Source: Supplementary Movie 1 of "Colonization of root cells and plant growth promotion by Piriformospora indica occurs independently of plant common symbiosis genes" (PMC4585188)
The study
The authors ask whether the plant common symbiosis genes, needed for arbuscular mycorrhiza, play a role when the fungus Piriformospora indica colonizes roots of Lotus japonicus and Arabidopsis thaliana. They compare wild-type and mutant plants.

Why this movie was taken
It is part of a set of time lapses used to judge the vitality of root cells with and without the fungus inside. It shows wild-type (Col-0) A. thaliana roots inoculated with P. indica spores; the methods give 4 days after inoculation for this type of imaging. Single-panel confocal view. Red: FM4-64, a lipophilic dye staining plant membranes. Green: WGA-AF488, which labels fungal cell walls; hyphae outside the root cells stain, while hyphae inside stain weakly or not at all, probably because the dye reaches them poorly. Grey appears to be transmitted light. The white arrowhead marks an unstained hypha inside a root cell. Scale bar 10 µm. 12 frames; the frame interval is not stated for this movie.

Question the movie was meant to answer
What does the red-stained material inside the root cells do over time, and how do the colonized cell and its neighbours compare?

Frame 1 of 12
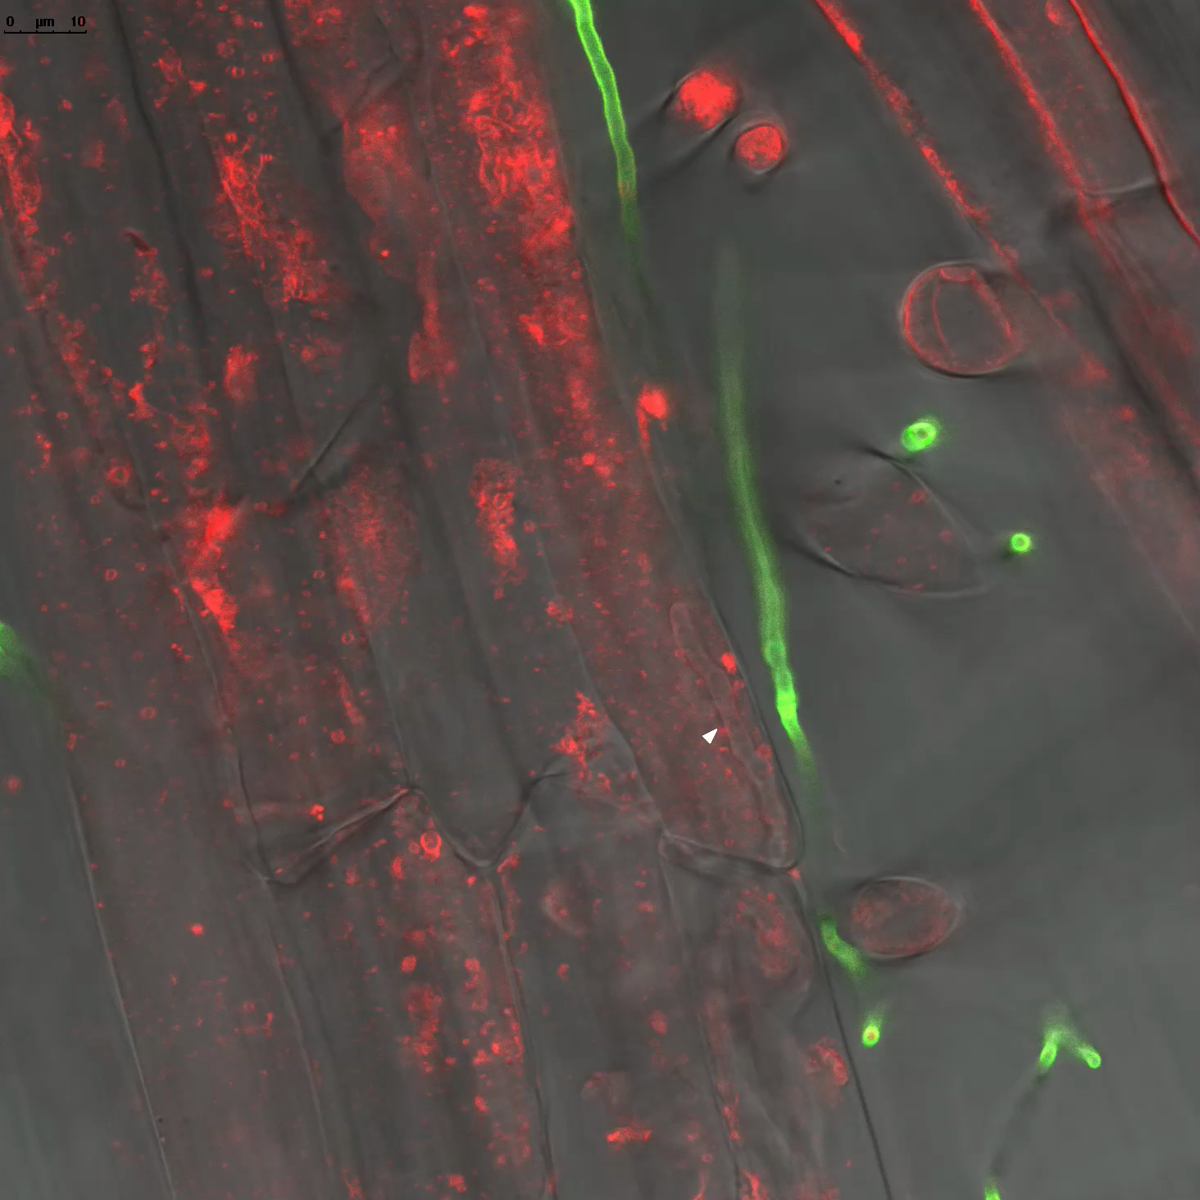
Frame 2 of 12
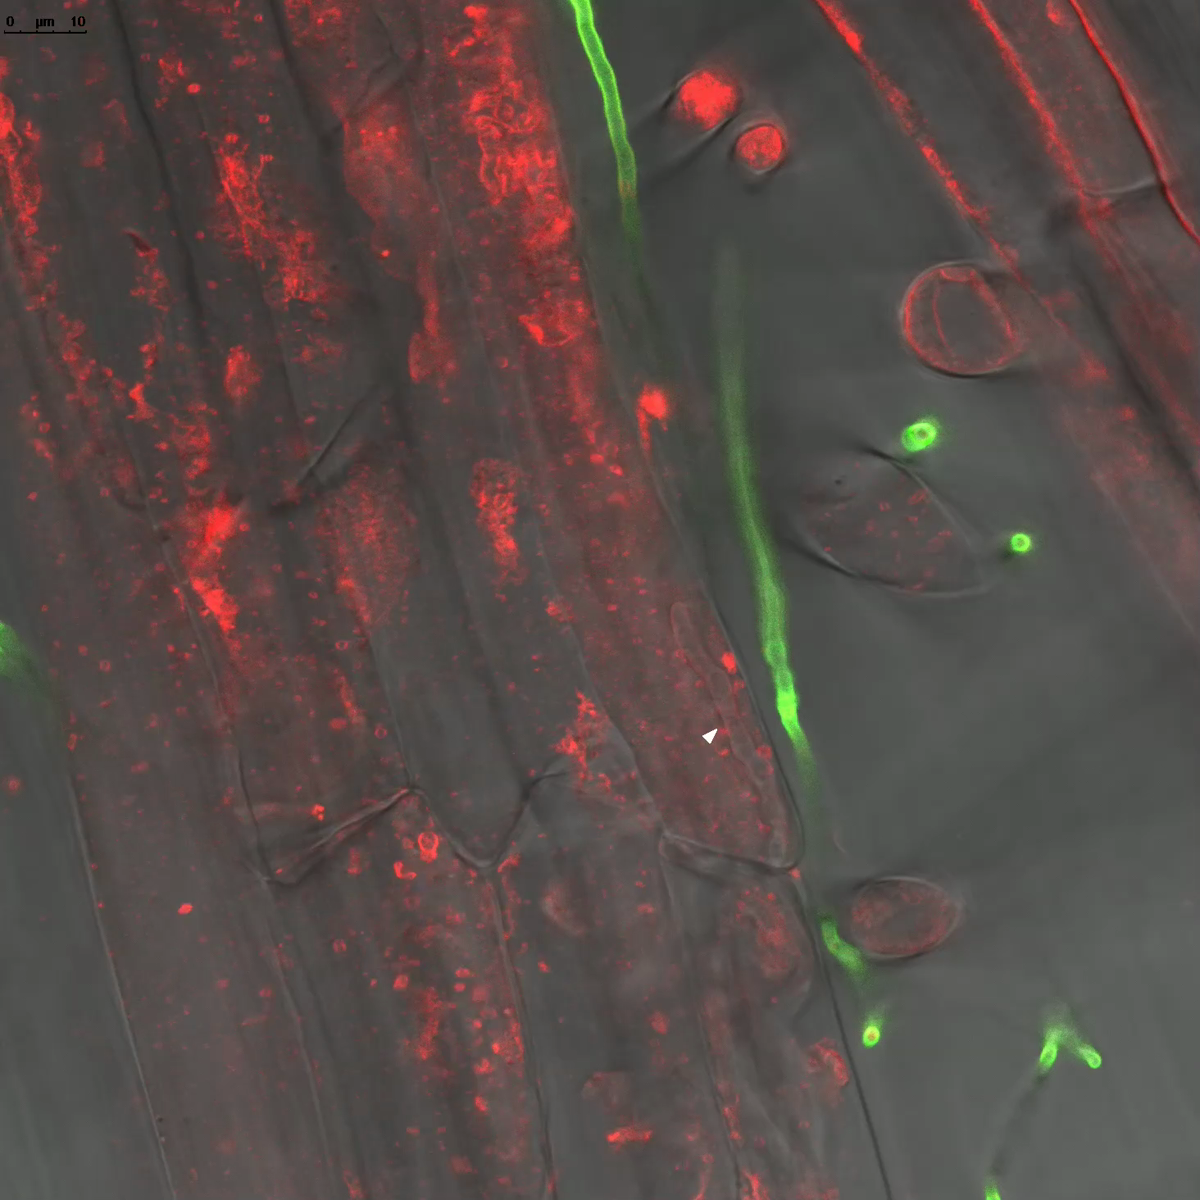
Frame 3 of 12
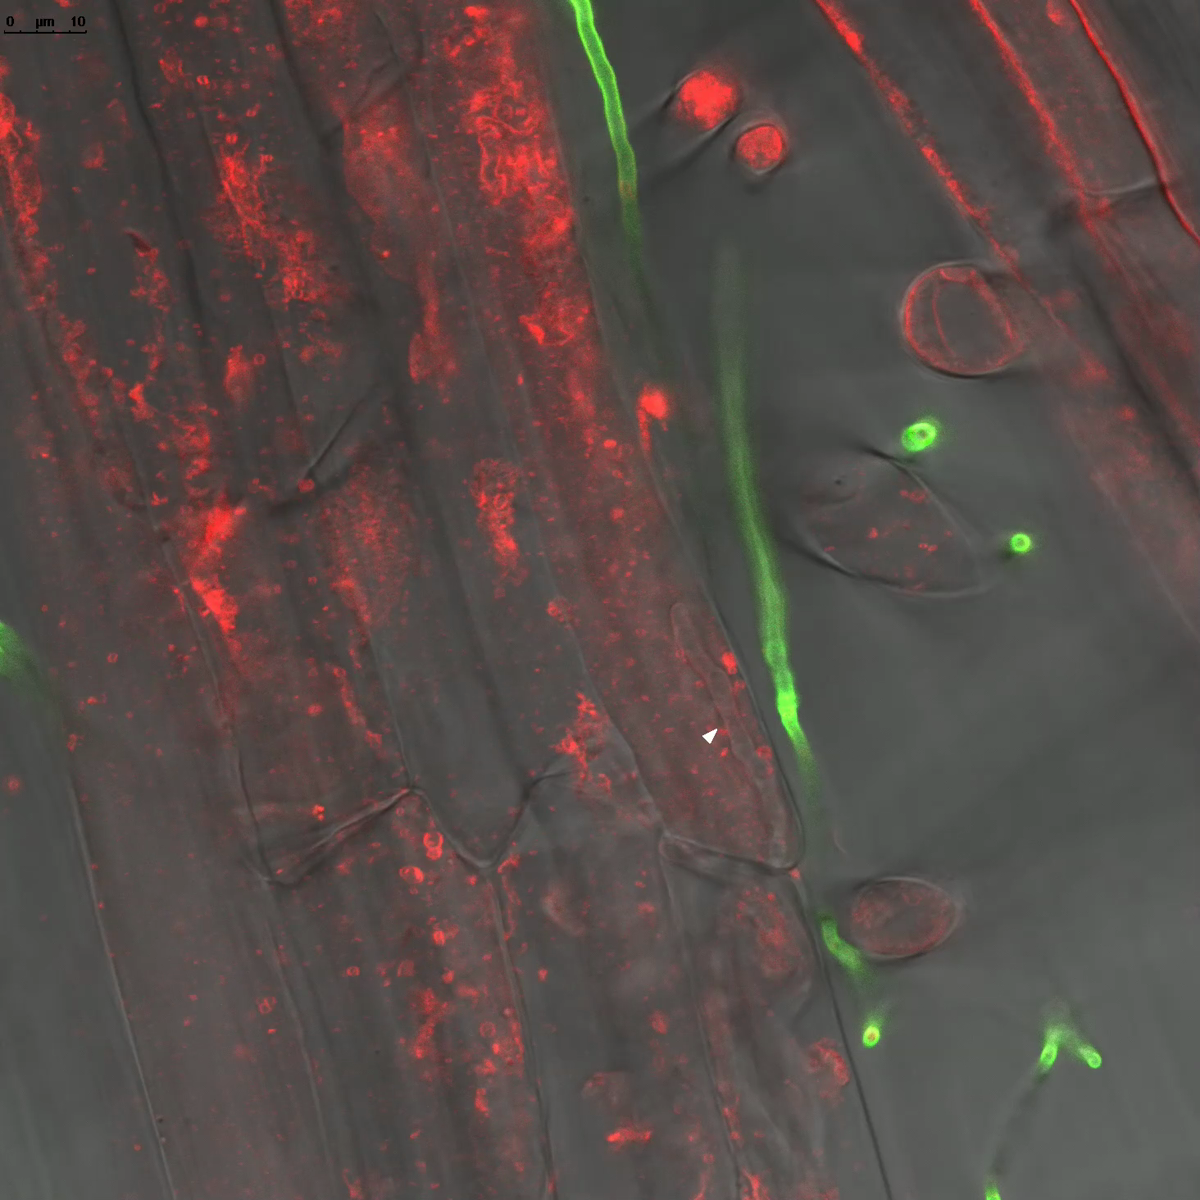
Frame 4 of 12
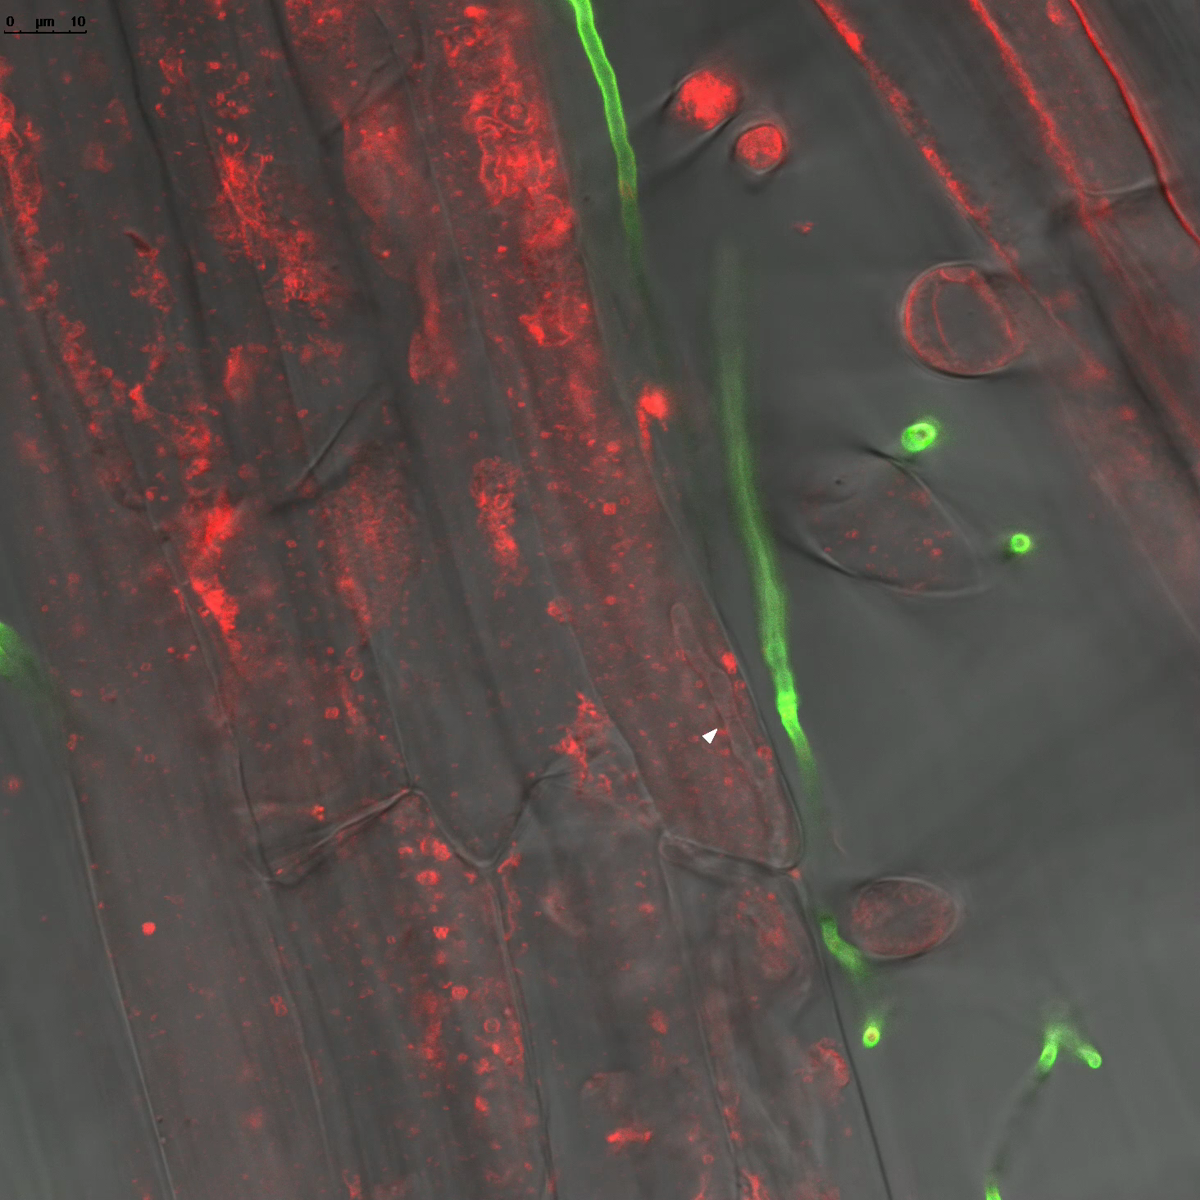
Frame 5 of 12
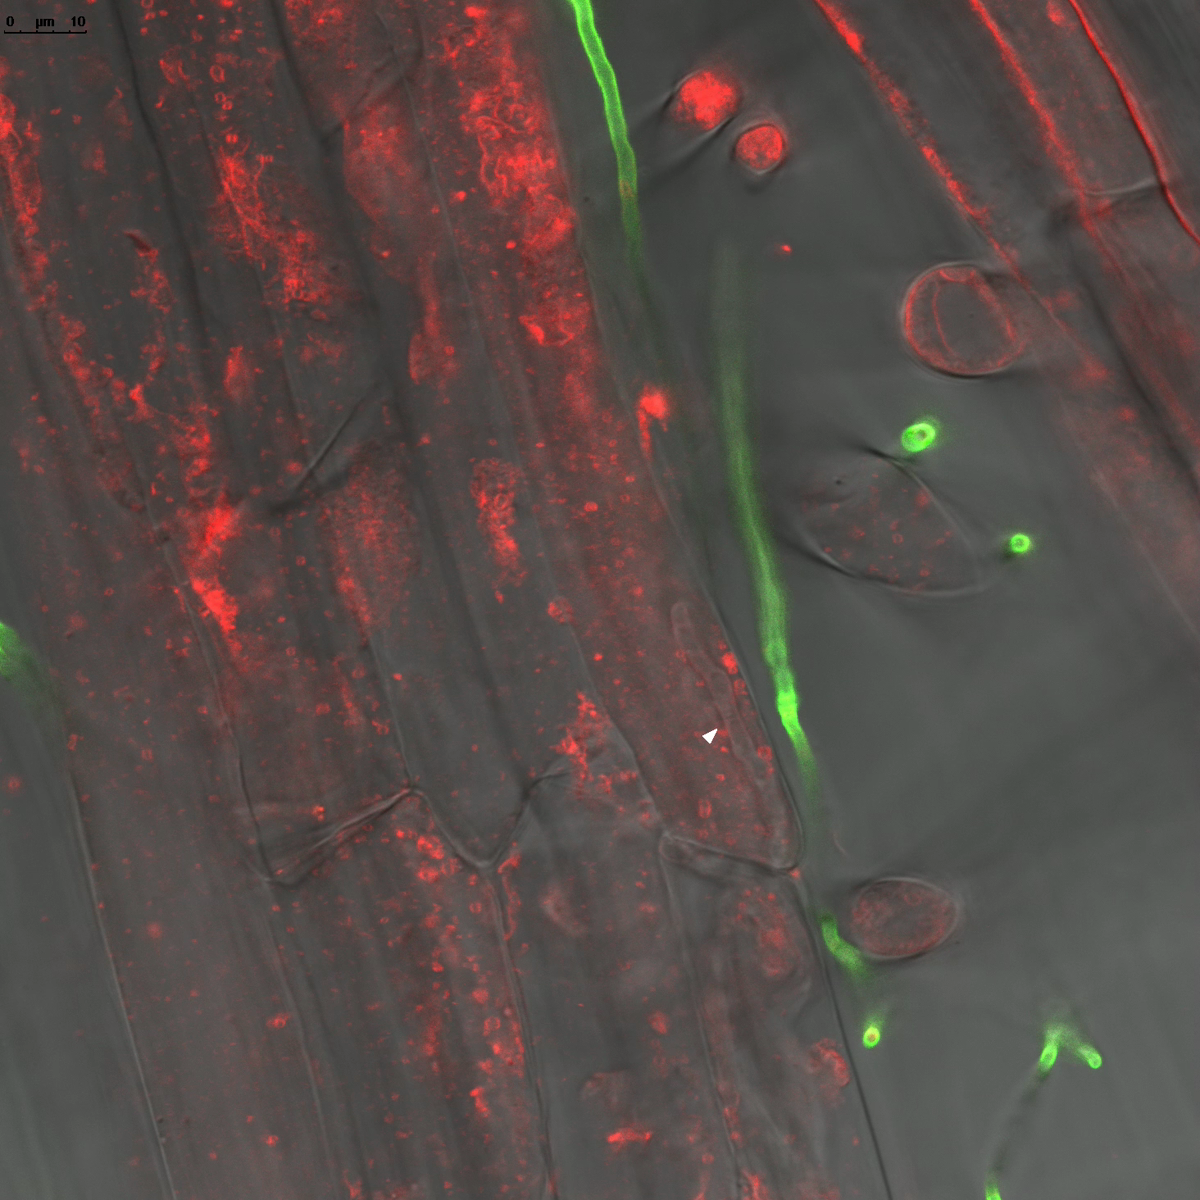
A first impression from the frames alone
A row of host membrane bodies stays fixed along the intracellular hypha while nearby cytoplasm is remixed. Seen in the frames, with the earlier measurements: at least seven FM4-64-stained bodies beside the hypha, including the brightest, hold within about 0.4 µm in all twelve frames. The fine pattern more than about 4 µm away is lost between one frame and the next. Inference: compartments may be tethered at the plant-fungus interface, trapped in stagnant cytoplasm there, or wedged between hypha and wall. Bodies held on both flanks make simple wedging against the outer wall an incomplete explanation.

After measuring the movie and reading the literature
Membrane bodies stay put beside an intracellular hypha
In the one colonized wild-type root cell of this movie, eight to ten stained bodies beside a Piriformospora indica hypha stay in place for about a minute while the stained material farther away in that end of the cell keeps moving, but a fungus-free neighbouring cell end holds as many fixed bodies and the pattern did not repeat at two other hyphae.

A P. indica hypha lies in the tapered end of a wild-type Arabidopsis root cell that the authors class as active. The first reader saw stained bodies beside it that hold still while nearby material is remixed.

What counts against a fungal cause comes first. The tapered end of the fungus-free neighbour holds 11 fixed sites in 194 µm², as dense as the zone beside the hypha, though in clumps rather than a row. In the pollux movie, neither of two hyphae has a clear excess of fixed bodies. In the root without fungus, bodies sit fixed along walls and a rounded cell end while the interior moves. 

The observation itself holds, in 1 of 1 colonized cell. Eight bodies on both flanks were followed through all twelve frames; their largest excursions are 0.11-0.39 µm, with image drift under half a pixel. With peaks merged, ten fixed sites lie within 3 µm of the hypha and one elsewhere in the taper, on the far wall; one of the ten is at the end wall and one is dim. Near the hypha 32% of spots persist against 0.6% by chance; at 3-9 µm none do. The result survives a range of detection thresholds. The same outer wall just above the hypha has no fixed bodies, and some bodies lie on the inner flank, so wedging against that wall is not enough. Movie 2 shows a weak excess near hyphae, 27-31% against 16%, but in a stage 2 cell where dye outlines the hyphae themselves.

The cause is untested. I infer, at about 60%, that stained material rests in a sheltered layer beside the hypha as it does beside walls and cell ends. Specific tethering, early local arrest, or bodies outside the host cytoplasm remain possible; one optical plane over about a minute (default timing), without markers, cannot separate them.

The paper describes this cell as moving like its neighbours, and reports immobile beside moving structures only for stage 2. Figure 2 shows this very field without remark. Tethering of chloroplasts at Phytophthora haustoria is known, and autophagy puncta are enriched in cells touching this fungus. What is left as new is a position: fixed bodies beside one hypha in a cell called stage 1. It is real, modest and unreplicated. The deciding test is displacement against distance for many hyphae and matched fungus-free cell ends, with z-stacks.

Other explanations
1. Specific docking or tethering at the membrane round the hypha (about 12%). For: both flanks, 10 sites near against 0 in the taper interior. Against: 1 hypha only, 0 of 2 in Movie 4, equal fixed density in a fungus-free end, no marker.
2. Early local arrest before stage 2 (about 15%). For: stage 2 is described as immobile structures next to moving vesicles; weak gradient in Movie 2. Against: fixed clumps occur equally in fungus-free neighbours, and no later time point of this cell exists.
3. Bodies outside host cytoplasm, in wall, interface matrix or fungus (about 11%). For: fixed position. Against: some are rings like mobile host vesicles, and some flicker or creep. Needs z-stacks.
4. Artefact of drift, codec, repeated frames or arrowhead (under 2%): nearby spots change at every frame; only one body touches the arrowhead.
Wedging against the outer wall alone is incomplete because of inner-flank bodies.

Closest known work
Nearest, opened: PMC4585188, the source: immobile beside mobile structures in colonized cells, at stage 2, not located relative to the hypha. Left as new: their position beside one hypha in a cell called stage 1.
PMC12481158 (passages opened): chloroplasts tethered at the membrane round Phytophthora infestans haustoria, citing earlier optical-tweezer work. Same: organelles held at a host-microbe membrane. Differs: organelle, host, microbe, and tethering was actually tested.
PMC12671557 (passages opened): autophagy puncta enriched in Arabidopsis root cells touching this fungus at 10 days; counts, no motion.
PMC6934022 (passages opened): TPLATE-GFP along young perifungal membranes in arbuscular mycorrhiza; no immobility test seen.
PMC4694143 (passages opened): host membrane and cytosol aggregate at the rice blast interfacial complex; a focal body, not a row.
PMC5854130 (abstract opening in search only): membrane round powdery mildew haustoria has ER-like properties.
No report of a fixed row of FM4-64 bodies along a P. indica hypha found in eight openly licensed searches.

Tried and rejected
Drift, bleaching, repeated frames. Chance overlap of crowded spots: rejected, 32% persistent against 0.6% by offset control. Threshold choice: result holds from 6 to 15. Blindness away from the hypha: rejected by 17 sites higher in the cell and 11 in the neighbour's end. Repeat in Movie 4: none. Movie 2 by distance: weak, confounded excess. Wall proximity as sole cause: the hypha-free outer wall is empty, yet in Movie 3 49.5% of spots within about 1.5 µm of walls persist against 8-14% at 1.5-5 µm; this is inflated by continuous membrane lines, uses an assumed pixel size, and the 5-9 µm bin (52%) does not fit and probably includes other edges. In Movie 1 spots on the hypha's own centreline (<1 µm) away from the wall persist at 0%, as expected if the bodies flank rather than overlie it.

